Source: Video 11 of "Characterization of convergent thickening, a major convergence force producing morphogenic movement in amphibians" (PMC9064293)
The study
The authors use explants, grafts, mechanical measurements and time-lapse imaging to study convergent thickening, a movement of the involuting marginal zone (IMZ, the ring of tissue that rolls inside through the blastopore), and how it relates to convergent extension.

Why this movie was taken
It is an assay of contact between superficial epithelium and deep tissue. Two explants of deep marginal zone stripped of its own epithelium, ventral (VMZ) on the left and dorsal (DMZ) on the right, sit on fibronectin-coated substrate, vegetal end down. A strip of animal cap epithelium (the dark strip) was grafted lengthwise on each. From bottom to top it crosses lower IMZ, upper IMZ, then non-involuting marginal zone (NIMZ) and animal cap deep tissue. No fluorescent marker or drug. A cover glass holds the strip down at first and is removed between time points 11 and 12, about half an hour in. 3 min between time points; the file appears to repeat frames. Printed clock 17:04:42 to 21:52:18, stage 10 to 12. Scale bar 500 µm.

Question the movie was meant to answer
How do the area and shape of the grafted epithelium change over time on each region of deep tissue, and do the ventral and dorsal explants differ?

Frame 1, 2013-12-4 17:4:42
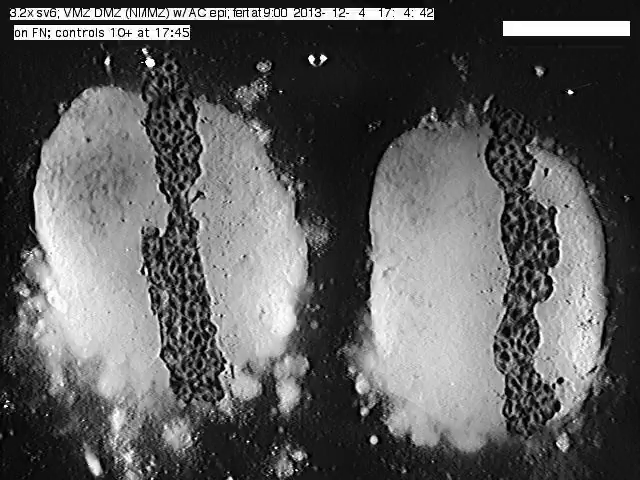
Each explant is a slab of deep marginal zone cells, a mesenchyme that in the embryo is covered by a cohesive epithelium. The IMZ normally narrows toward the blastopore and rolls inside. From other work, convergent thickening acts around the whole marginal zone from early gastrulation, shortening its circumference while the tissue thickens. Convergent extension, driven by mediolateral intercalation, becomes prominent later, mainly dorsally.

One plausible basis for thickening is that IMZ deep cells come to favour contact with each other over contact with epithelium, like a liquid whose surface tension rises. The graft probes this. The same animal cap epithelium lies on every region, so local differences in its spreading or shrinkage should mostly reflect the deep tissue beneath. The strip could, however, also contract by itself or be deformed passively as the deep tissue moves.

The assay is at its starting state, at the onset of gastrulation. Both strips, visible by their animal cap pigment, run nearly end to end as continuous sheets of closely packed cells, with no consistent narrowing over the IMZ. Their notches and necks probably come from cutting and placement, and the cover glass still holds them down, so current shape says little about affinity. The deep tissue is broad and smooth, with loose, rounded cells shedding at the vegetal end.

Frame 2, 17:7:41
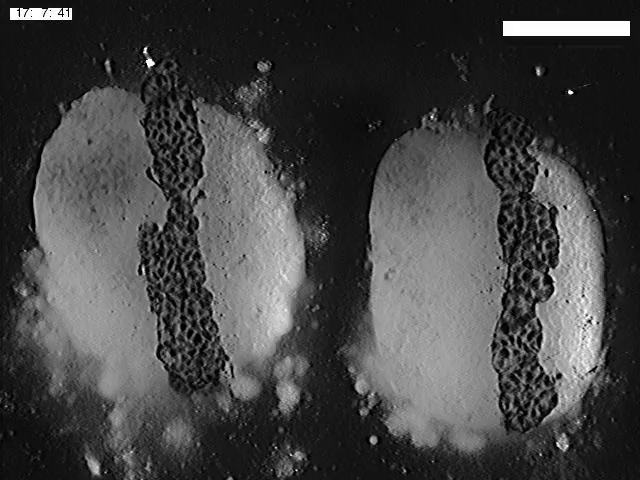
The grafted epithelium is probably still settling onto the deep cells rather than responding to which region it touches. Over three minutes both strips shorten slightly at their vegetal ends, the ventral one by a few tens of micrometres, while parts of their length become marginally broader. The change is similar over IMZ and NIMZ and in both explants. A freshly cut epithelial sheet carries tension, so a likely cause is elastic recoil along the strip, perhaps with some flattening by the cover glass. Affinity-driven retreat should instead shrink the epithelium's area preferentially over IMZ.

The ventral strip stays continuous through its narrow neck, which widens slightly. Just above the neck, the cut edge on one side swings outward by roughly 30 µm, while the loose flap on the other side was already there at the start. Both are probably cutting edges rather than active protrusions. The deep tissue keeps essentially the same outline in both explants, so neither shows measurable convergence yet. Dimmer lighting changes the deep tissue's brightness, not its state.

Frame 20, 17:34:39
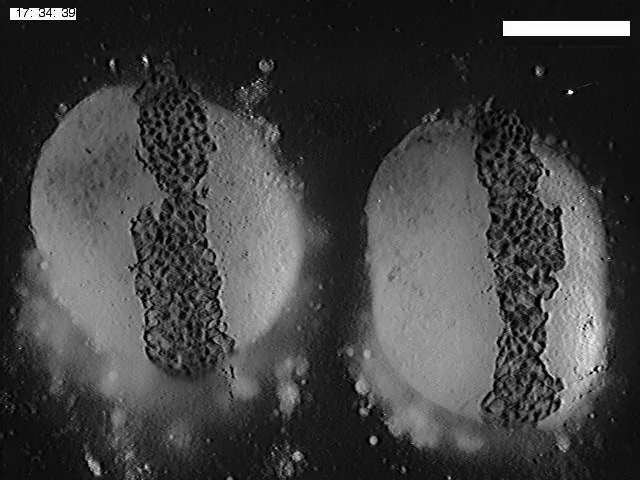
The grafted epithelium spreads sideways over the deep tissue in both explants and does not retreat from the ventral IMZ. The ventral strip shortens by roughly 70-80 µm but widens by about a quarter to a third along much of its length, a net gain in area. Slow recoil alone would not readily add area, so the settling inferred earlier is incomplete. The epithelial cells probably flatten and crawl outward from their cut edges, as in other freshly grafted epithelia, aided by the cover glass. Paler, looser-looking cells over the lower ventral IMZ fit such thinning, although blistering or weakening adhesion there is possible.

Part of the shortening is carried from below: the deep surface of both explants' vegetal halves shifts animally by about 20-45 µm, and ventrally it also closes in from the flanks as the angular vegetal edge rounds off. Surface tension smoothing a cut edge would do this, and early spreading of IMZ deep cells toward the NIMZ could add to it. The dorsal strip also broadens animally and flares at its vegetal end, but a waist between them over the IMZ barely widens, a possible first regional difference. Neither explant narrows clearly above its vegetal end, so convergence is not yet evident.

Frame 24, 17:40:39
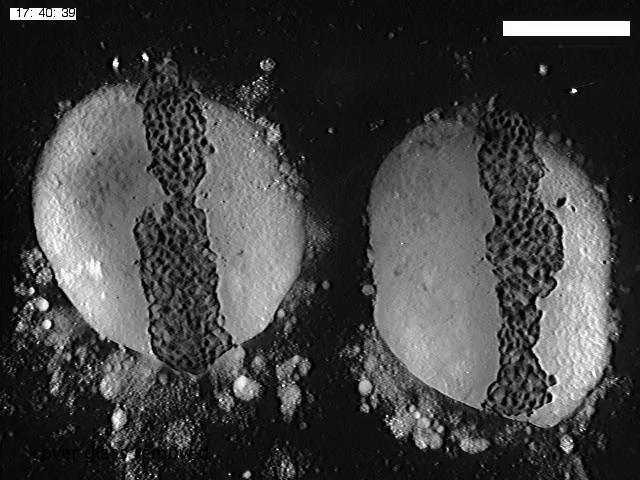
Released from the cover glass, both tissues begin to take up shapes set by their own tension and adhesion. The deep explants keep almost the same outline, but individual cells now bulge at their surfaces and shading deepens toward the flanks, as expected if compressed tissue is rounding up into a dome. Sharper vegetal margins mostly reflect clearer optics.

The grafted epithelium contracts modestly. The ventral strip narrows by roughly 50 µm over the NIMZ and less over the IMZ, while the dorsal strip narrows at its IMZ waist and vegetal flare but barely over the NIMZ. Much of this follows release by a few minutes, so viscoelastic recoil or active contraction is likelier than purely instant springback. Part of the widening I attributed to crawling was therefore probably compression.

Ventral shrinkage is not concentrated over IMZ, so it does not support regional affinity; the dorsal pattern fits it better but is too brief to separate from recoil.

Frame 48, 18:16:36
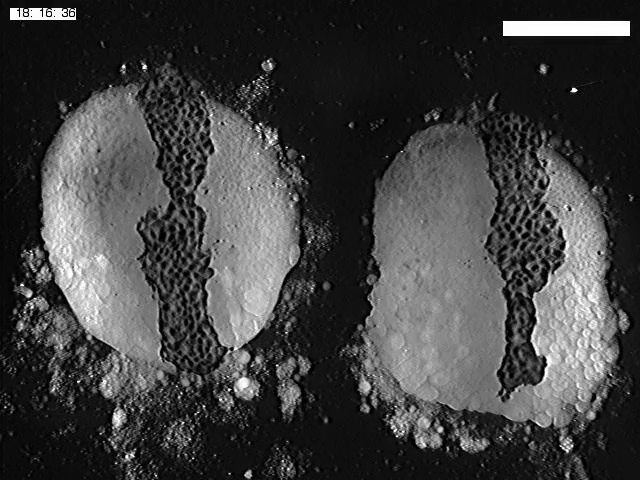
The grafted epithelium now contracts regionally: it gives up area over the lower IMZ while largely holding it over the NIMZ and animal cap tissue. Dorsally, the vegetal flare narrows by about a third and its end retreats from the explant margin. The neck above it also thins, its cells becoming smaller and darker, while the strip farther animally stays broad. Ventrally, the lower strip narrows by roughly 20-30%, revising my earlier reading that shrinkage there was not regional.

Recoil should fade and affect the whole strip, so this sustained, local change better fits deep IMZ cells losing affinity for epithelium, although locally triggered epithelial contraction remains possible. Passive deformation is a poor explanation: the dorsal vegetal deep tissue slightly broadens beneath the shrinking graft, and the ventral explant narrows only about 5%.

Dorsal lower IMZ deep cells round up and bulge at the surface, with the vegetal flank filling out, probably through loosening and spreading on fibronectin. Similar large cells appear later, and fewer, ventrally.

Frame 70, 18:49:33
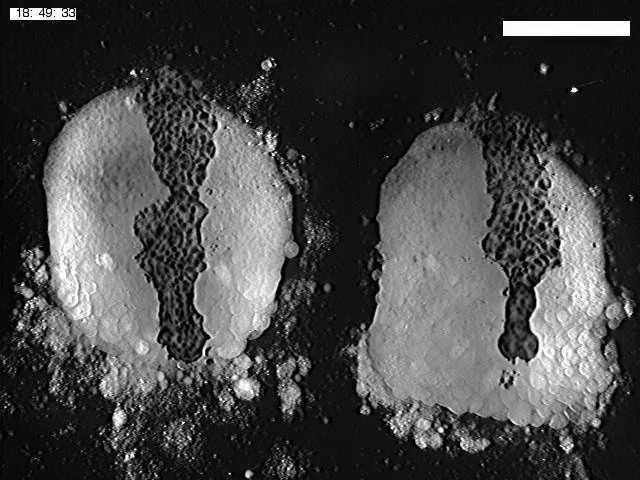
The epithelium keeps giving up contact with the lower IMZ and holds its ground farther animally, strengthening the case for a regional difference in affinity. Dorsally, the strip's vegetal end retreats by another 80-100 µm and its ragged flare rounds into a compact, dark bulb of crowded cells. A few epithelial cells separate and stay behind, moving animally about half as far, so the strip is probably slipping over the deep cells as well as being carried by them. Deep IMZ cells on one flank of each explant also shift animally by roughly 20-25 µm, as expected if they spread over the NIMZ, which IMZ deep cells do in comparable explants from this study.

The neck shortens but thins little, while the broad epithelium just animal to it keeps its width, leaving an abrupt shoulder. That is a likely boundary in deep-cell properties, though the sheet's own tension could also do the pulling. Ventrally, the same change follows more mildly: the lower strip narrows by about a quarter, the rest barely.

Both deep explants narrow by only about 4%, the dorsal one above its vegetal end, which splays slightly. This modest early convergence cannot explain the epithelial loss. Large rounded cells now also emerge along the ventral vegetal flank.

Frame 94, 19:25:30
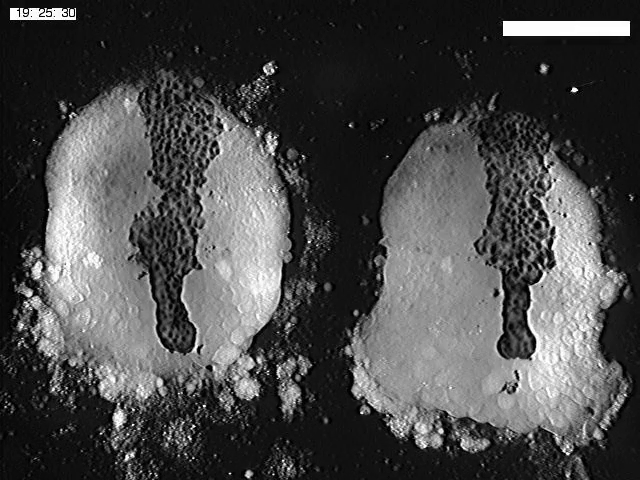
The ventral lower IMZ now expels its epithelium much as the dorsal one did earlier, so the two sides seem to differ more in timing than in kind. The ventral strip narrows there by roughly a fifth, its end retreats about 30 µm, and it forms a neck, a rounded dark tip and a shoulder. The surrounding ventral deep tissue narrows only about 2%, so passive squeezing again cannot account for the loss. Farther animally the same sheet does the opposite: its old constriction over the probable NIMZ widens from about 120 to 150 µm, with loosened cells along the notch edge. Loss and gain within one strip argue against general contraction and fit a regional difference beneath it.

The dorsal graft changes much less: its neck and bulb thin by about 10%, and its tip hardly moves. The cells left behind, however, now travel vegetally by about 30 µm, and their gap to the tip grows by about 40 µm. The deep surface has thus reversed its earlier animalward drift and slips beneath a graft probably held by the sheet animal to it. A similar reversal near stage 10.5 is described for naked dorsal explants in this study.

The dorsal deep tissue narrows by about 4% beside the broad epithelium, while its vegetal end splays. Flattened, elongated cells at one vegetal corner suggest spreading on fibronectin. The resulting waist is consistent with convergence, but spreading below exaggerates it.

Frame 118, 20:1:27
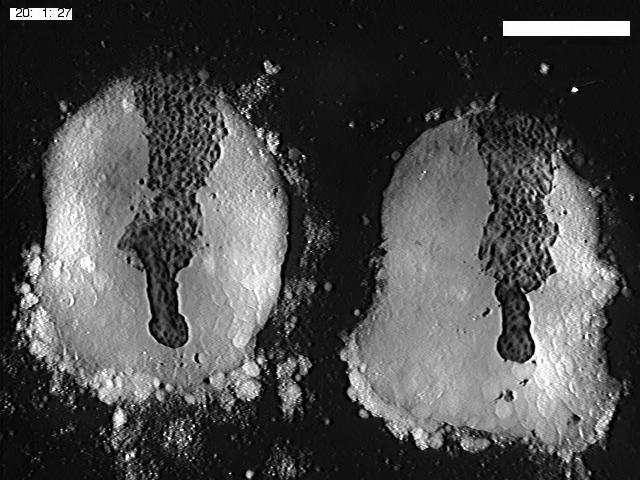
The dorsal deep surface keeps moving vegetally past the compacted epithelium, and faster. An epithelial fragment beside the neck travels vegetally by roughly 80 µm and the cells left behind by about 30 µm, while the tip shifts only about 15 µm. The broad epithelium advances part of the way too: its cells stretch along the axis, its edge becomes jagged and the neck shortens. Probably the broad sheet still grips the deep cells and is carried, while the neck and bulb, poorly attached, are not. The flow could be early dorsal extension, whose mediolateral intercalation begins about two hours after gastrulation onset (PMC5896886), but the deep tissue hardly narrows, so spreading on fibronectin remains an alternative.

The ventral lower IMZ has nearly finished expelling its graft: the neck barely narrows, although the tip retreats about 20 µm as a nearby cell fragment moves vegetally. The ventral deep flank still drifts slightly animally, so it has not reversed as the dorsal one has. At the shoulder, one epithelial corner reaches sideways by about 45 µm, with stretched cells behind it, and the constriction over the probable NIMZ goes on widening. Both suggest spreading just animal to the low-affinity zone.

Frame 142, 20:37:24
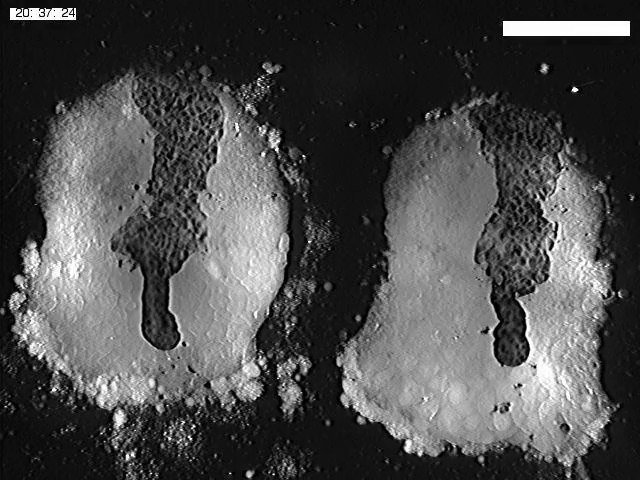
The two grafts now reshape differently over the more animal tissue, while the compacted lower-IMZ segments are nearly stable. The dorsal strip narrows by roughly 10-15% partway up the probable NIMZ yet holds its width just animal to the neck. The deep tissue beside this new waist barely narrows, so passive squeezing is unlikely. The broad part may be gripped and carried by deep cells, stretching the sheet behind it, although local contraction is possible. The ventral strip instead widens: its old NIMZ constriction opens from about 165 to 185 µm and the shoulder broadens by about an eighth, consistent with continued spreading on deep cells that bind it. The ventral neck thins by only about 5%.

Dorsally, the fragment beside the neck moves another 70 µm vegetally and the cells left behind about 50 µm, against 15-20 µm for the tip, so slippage continues. The neck shortens and pinches against a rounder bulb, like a cohesive, poorly attached tissue minimising its surface.

The dorsal deep tissue narrows by a few percent through its mid-IMZ as its vegetal margin advances, consistent with convergence and early extension. The ventral explant mainly spreads at one vegetal flank, and its deep flank no longer drifts animally.

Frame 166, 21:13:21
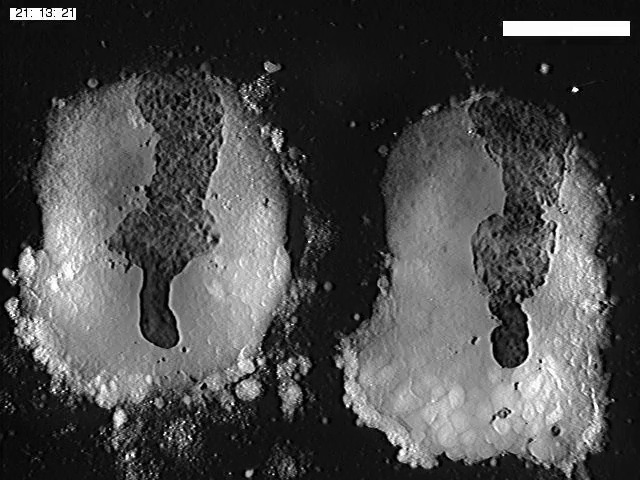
The lower-IMZ epithelium has nearly reached its most compact shape, while the more animal epithelium still responds to the deep cells beneath it. Both tips move less than about 10 µm, and the ventral neck and dorsal bulb keep their widths. The ventral shoulder broadens by roughly a tenth, with a ragged edge and separating cells, and the constriction animal to it opens by nearly a fifth, which suggests spreading over deep tissue that still binds epithelium. The smooth-edged neck beside it looks more like poorly attached tissue.

Dorsally, the broad sheet loses its jagged vegetal corner and rounds into a barrel, while the waist animal to it narrows by about an eighth. The neck is now a small bead above the bulb, and nearby fragments still move 25-60 µm as the tip stays put, so slippage continues more slowly.

The ventral deep flank has now reversed too: its surface moves vegetally by roughly 50-70 µm beside a stationary neck, more than half an hour after the dorsal reversal. Late ventral extension is possible, but the ventral explant keeps its width above its vegetal end, so spreading on fibronectin is likelier. One dorsal IMZ flank moves inward and the opposite vegetal corner withdraws, consistent with convergence, though reduced spreading could contribute. Large rounded cells now dome across the dorsal vegetal end, perhaps through weakened deep-cell cohesion.

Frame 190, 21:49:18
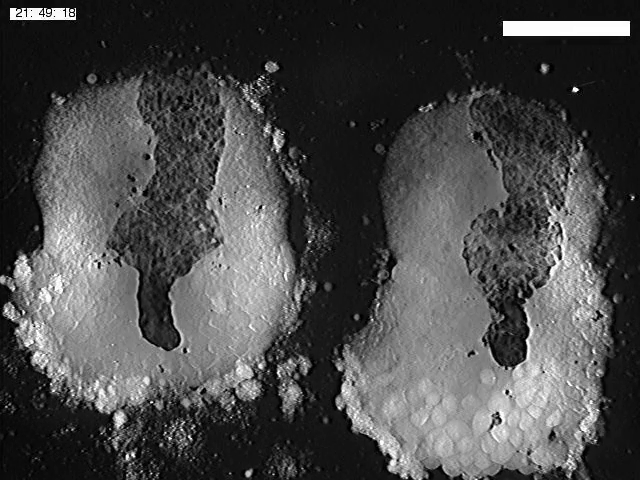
The dorsal epithelium now spreads over the more animal tissue while its lower-IMZ end stays compact. The broad sheet widens steadily by about a fifth, fastest in the second half of the interval, without shortening, so it gains area. Its cells form a scalloped edge and look paler centrally, probably because they flatten and crawl on deep cells that still bind epithelium. The deep tissue beneath narrows by only about 3%, so lateral stretching by the substrate is unlikely. In a companion recording of ventral deep tissue, animal cap epithelium likewise contracts first and then spreads again, but only animal to a sharp limit.

The bulb keeps its width and its tip barely moves, while nearby fragments travel 20-50 µm, mostly vegetally beside it, so slippage continues. The dorsal vegetal margin advances by perhaps 40-70 µm as the tissue narrows slightly animal to it, which strengthens the case for convergence and extension, although crawling on fibronectin may contribute. Large rounded cells still cover that end.

The ventral tip is essentially stable, but the epithelium above it still spreads: the old NIMZ constriction opens from about 220 to 255 µm and the shoulder now tapers into the neck, whose animal end widens by about a tenth. The ventral deep explant scarcely changes width above its spreading vegetal end, with no comparable convergence.

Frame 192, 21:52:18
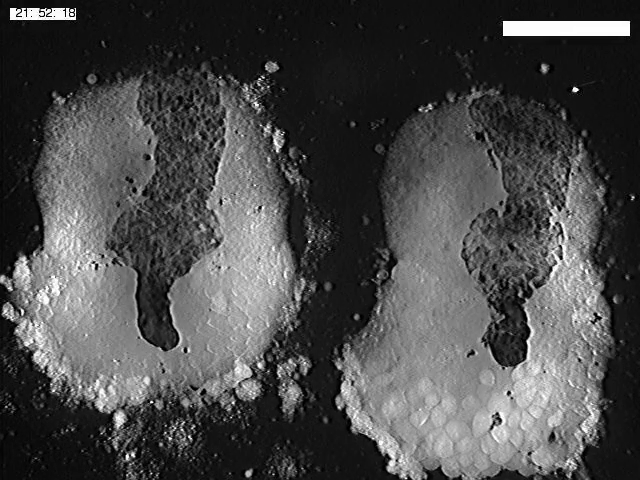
Neither explant visibly changes in these three minutes beyond edge shifts of a few micrometres. The ventral neck and tip and the dorsal bulb keep their compact, smooth-edged form, and the sheets animal to them stay broad and ragged. The lower-IMZ contraction has therefore settled close to a steady shape by stage 12, probably a balance between the epithelium's cohesion and its weak hold on the deep cells. Three minutes is too short to show whether the slower spreading and slippage have stopped.

Over the whole movie, the same epithelium lost about 60-65% of its area over the lower IMZ of both explants, the dorsal loss finishing first, yet held or spread farther animally. This supports a regional fall in deep-cell affinity for epithelium, shared by ventral and dorsal tissue, although locally triggered epithelial contraction is not excluded. Both deep explants also narrowed above their vegetal ends, the ventral one by roughly 10% and only until about 19:25, the dorsal one by nearly a fifth and to the end. With unmarked regional boundaries and one explant of each kind, the dorsal-ventral difference remains tentative.

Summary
In this assay, deep cells and an identical epithelial graft adjust their shared contact area through adhesion, cohesion and tension. Under the cover glass (17:04-17:34), the strips mainly broadened, partly through compression; after release they contracted modestly. From about 17:40 the epithelium compacted over the lower IMZ of both explants. The dorsal neck reached its final width by 18:16 and its end became a bulb by 18:49, after its tip had retreated roughly 230 µm. The ventral neck reached its final width by about 19:13, and its tip had retreated about 85 µm by 19:25.

The deep surface moved too. Parts of both IMZs first drifted animally, as if spreading over the NIMZ, then turned back: the dorsal side around 19:00-19:25, the ventral flank only after about 20:25. From then on, dorsal epithelial fragments moved vegetally past an almost stationary bulb. Farther animally the epithelium held or spread. The ventral constriction over the probable NIMZ opened from about 100 µm at 18:01 to 255 µm at 21:49, and the dorsal broad sheet widened late.

Both deep explants narrowed above the vegetal end and lengthened, the ventral one by roughly 10% before 19:25, the dorsal one by nearly a fifth and throughout. Spreading on fibronectin contributes to both shapes.

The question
Partly answered. Epithelium over the lower IMZ lost about 60-65% of its area in both explants, dorsally between 17:40 and 18:49, ventrally by about 19:25-20:00, becoming smooth-edged and compact. Farther animally it kept or gained area: from 17:40 to 21:52 the dorsal broad sheet widened by roughly 30%, and the ventral shoulder grew from about 335 to 450 µm.

The dorsal loss finished about half an hour earlier and its tip retreated farther, but the fractional loss and final necks are similar, so the difference is mainly in timing. A dorsal waist already present at 17:04 exaggerates it. Falling deep-cell affinity fits best, but affinity itself was not measured. Active repulsion at epithelium-mesoderm contacts would look alike; in Xenopus, ephrin-Eph repulsion separates ectoderm from mesoderm better than adhesion differences do (PMC5537356). Upper IMZ cannot be separated without boundary markers, and there is one explant per side.

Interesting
1. By 21:52, each epithelial shoulder lies near a notch in the explant outline. In another recording of ventral tissue from this study, the epithelium also re-spreads only to such a notch. This may mark a sharp IMZ-NIMZ boundary. Moderately sure of the alignment, unsure of identity. Test with fate-mapped labels, *brachyury* staining, and grafts shifted along the axis.

2. Dorsal fragments moved about 20-75 µm per 36-minute interval past a nearly stationary bulb (19:25-21:49), so compacted epithelium probably slips over deep cells, held by the sheet animal to it. The flow began near the expected start of mediolateral intercalation, about two hours after gastrulation onset (PMC5896886), so it may mark the switch toward convergent extension. Fairly sure of the relative motion, unsure of the cause. Cut the neck: a tethered bulb should then be carried vegetally. Tracking labelled deep cells on a non-adhesive substrate would separate extension from spreading.

3. Large rounded cells cover the dorsal vegetal end by 21:52. They could be vegetal or leading-edge mesendoderm cells, or IMZ cells losing cohesion. Sure they appear, unsure of identity. Test with lineage labels, *sox17* and *goosecoid* staining, cadherin imaging and a non-adhesive substrate.

